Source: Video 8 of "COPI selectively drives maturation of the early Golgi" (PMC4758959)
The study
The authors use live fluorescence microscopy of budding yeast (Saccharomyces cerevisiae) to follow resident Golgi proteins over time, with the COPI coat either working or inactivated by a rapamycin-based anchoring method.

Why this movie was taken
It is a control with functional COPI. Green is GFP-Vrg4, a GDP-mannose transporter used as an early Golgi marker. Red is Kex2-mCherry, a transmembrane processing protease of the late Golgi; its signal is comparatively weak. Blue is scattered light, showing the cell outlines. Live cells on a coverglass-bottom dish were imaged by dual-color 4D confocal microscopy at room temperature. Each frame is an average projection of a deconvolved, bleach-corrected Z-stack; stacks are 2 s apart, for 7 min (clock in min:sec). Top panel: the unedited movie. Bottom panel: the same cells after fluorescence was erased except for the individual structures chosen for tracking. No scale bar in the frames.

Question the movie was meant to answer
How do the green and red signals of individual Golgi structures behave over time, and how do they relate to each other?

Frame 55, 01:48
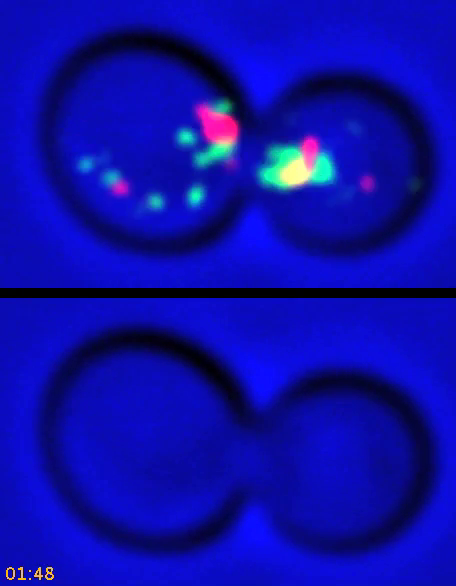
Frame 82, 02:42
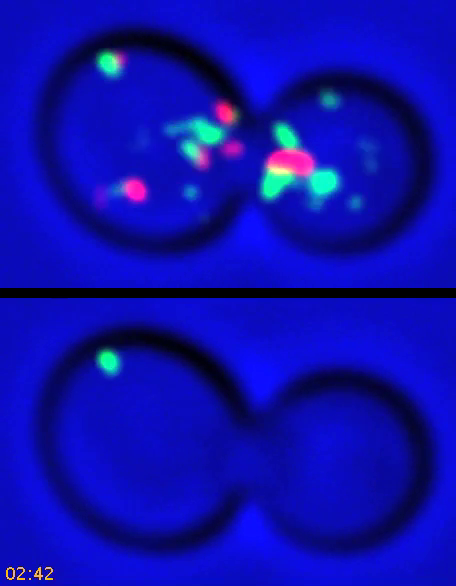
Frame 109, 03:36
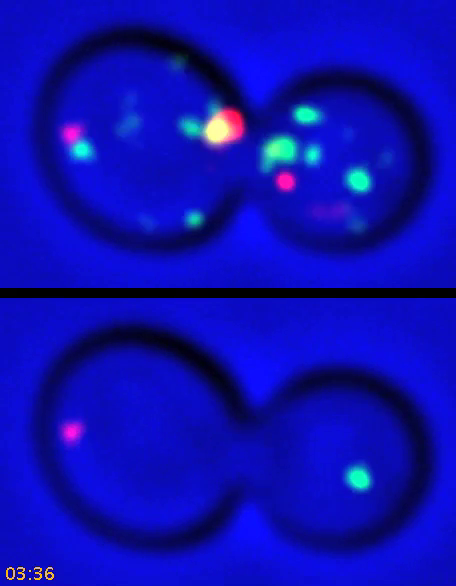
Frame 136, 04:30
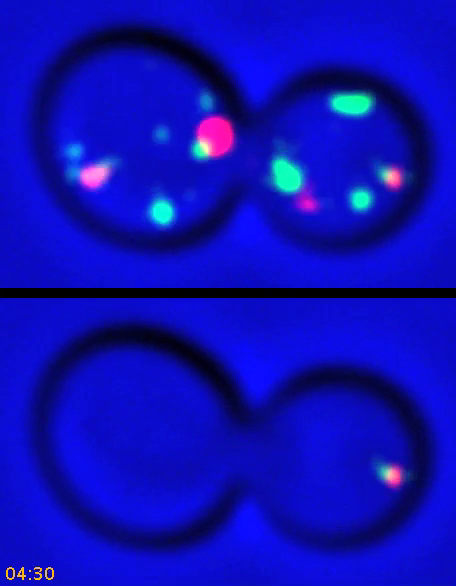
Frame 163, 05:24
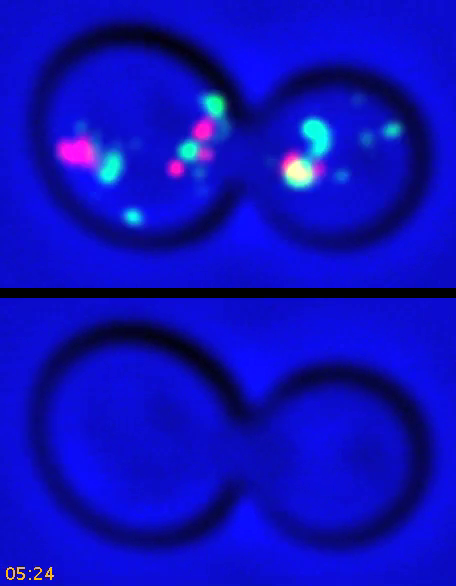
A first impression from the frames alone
A large Kex2 body outlives the tracked late phases about twofold, then collapses as a unit. Seen: a Kex2 body is prominent at the neck from about 3:00, becomes large by 3:36-4:36 and loses most signal between 4:44 and 4:50. That is about 100 s, against about 40 and 50 s for the tracked late cisternae. Inference: it may be several late cisternae clustered or fused, or one body repeatedly fed with Kex2. If it is a cluster of independently aging cisternae, loss within a few seconds is unexpected and suggests a coordinated end such as dispersal along actin cables or collective carrier formation. Movement or unclumping could also spread its signal below display threshold.

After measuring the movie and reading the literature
Long-lived Golgi spot is probably a cluster
In one yeast cell, a bright late-Golgi patch beside the bud neck lasts about two minutes, longer than two single Golgi compartments tracked in the same movie, but it starts from two spots and its final fading is no faster than that of ordinary spots.

Late Golgi cisternae usually carry the protease Kex2 briefly, so one bright Kex2 body beside a bud neck for two minutes deserves a check. First, what went against a simple account. If early cisternae docked on the body and refilled it as they matured, green contact should predict later red growth. It did not (r between -0.07 and 0.18; 11-82% of shifted controls did as well), and green touched the body again near the end. Refilling is therefore plausible but unproven.

The body itself is real. Joined, its track runs from frame 86 to 147, about 122 s, against 42 and 50 s for the 2 isolated cisternae. A stricter linker cuts it at a jump into 70 and 66 s pieces, so one continuous identity is a judgement. It begins as two spots, frame 85, that become one outline at 86, grows to twice the area of either tracked cisterna, and is sometimes lobed. For about half a minute it is compact. A group of touching or merged cisternae fits best, but one large cisterna is not excluded.

Its end is real loss of displayed signal. Mother-cell Kex2 falls from 417 to 194 units, and red elsewhere in the mother rises by only a fifth of the neck loss, so bright pieces did not simply move apart. Two small spots fade last. But shrinkage starts about 20 s before, and the final 10 s fall is no faster than the 4 other clean endings in the movie, 2-8 s. A collective trigger is unnecessary; none was tested. Clipping flattens the plateau, sharpens the fall and prevents counting members.

How general is it? All 5 Kex2 links of 50 s or longer in this movie lie at the neck and none of 11 elsewhere do, but two are halves of this body, leaving 4 objects; only this 1 of 4 ends with no substantial red beside it. One bud-side object is visibly several cisternae. Long links occur in 2 of 2 other movies, with likely identity swaps; none was shown to repeat the whole sequence.

Figure 11B displays the body but plots only isolated cisternae; the passages and supplement read do not discuss it. The nearest opened paper reports that single late cisternae shrink and fragment when they finish. What remains new is one descriptive example at the neck. Unclipped Z-stacks, super-resolution and a carrier marker would decide the cause.

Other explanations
(1) One fused or oversized cisterna, fed or simply slow: about 0.22. For: compact outline at 119-131, one rapid end, and no measurable green-to-red-growth coupling. Against: two-spot origin and lobes. A projection cannot exclude it.
(2) Coordinated exit or collective carrier formation by several cisternae: about 0.08. For: displayed mother Kex2 reaches its movie minimum and only about 20% of the neck loss appears elsewhere in the mother; this is the only 1 of 4 long neck objects that ends cleanly. Against: decline starts about 20 s earlier, and the final fall (10 s) is no faster than 4 of 4 other clean endings (2-8 s). No carrier or actin marker, so mechanism untested.
(3) Bright pieces simply moving apart: about 0.03; disfavoured by a check, though dim pieces below display floor cannot be excluded, and bud red rose by 68 units.
(4) Display artefact alone: about 0.02. Clipping exaggerates the plateau and sharpness, but area also changes; full Z-stacks and persistent other spots argue against focus.

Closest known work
Nearest: PMC6703704 (passages opened). Same: Sec7-labelled TGN cisternae shrink, fragment and become invisible at the end of maturation. Different: individual cisternae, Sec7 and clathrin, not a long Kex2 body at a neck.
PMC6504898 (passages opened): cis and late zones mix and segregate in maturing cisternae, contact and separation of cisternae; no long Kex2 body.
PMC5047698 (passages opened): COPI-dependent maturation; later-cisterna puncta emerge on maturing cisternae; no cluster lifetime.
PMC12458367 (passages opened): captures Kex2 vesicles at the neck, calls the neck often devoid of cisternae, and masks those present.
PMC10950332: abstract only. Late Golgi concentration at growth sites is recalled background, not confirmed by searches.
Left as new: a single descriptive example of a roughly two-minute neck-side compound Kex2 object followed to disappearance.

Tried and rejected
Clipped multi-Gaussian fits to count cisternae: amplitudes ran to the cap. Green coverage as a predictor of red growth: no support. Total Kex2 as conservation test: displayed signal only, because clipped. Link duration in other movies as single-cisterna lifetime: identity swaps. Neck episode 13-37 as another collapse: a large object is present again at frame 38. The earlier claim that the end fits a last-member clock is now only a suggestion, since green recontacts late. The two tracked cisternae's apparent abrupt ends each had a one-frame return (frames 122 and 160), so they are weak comparators.

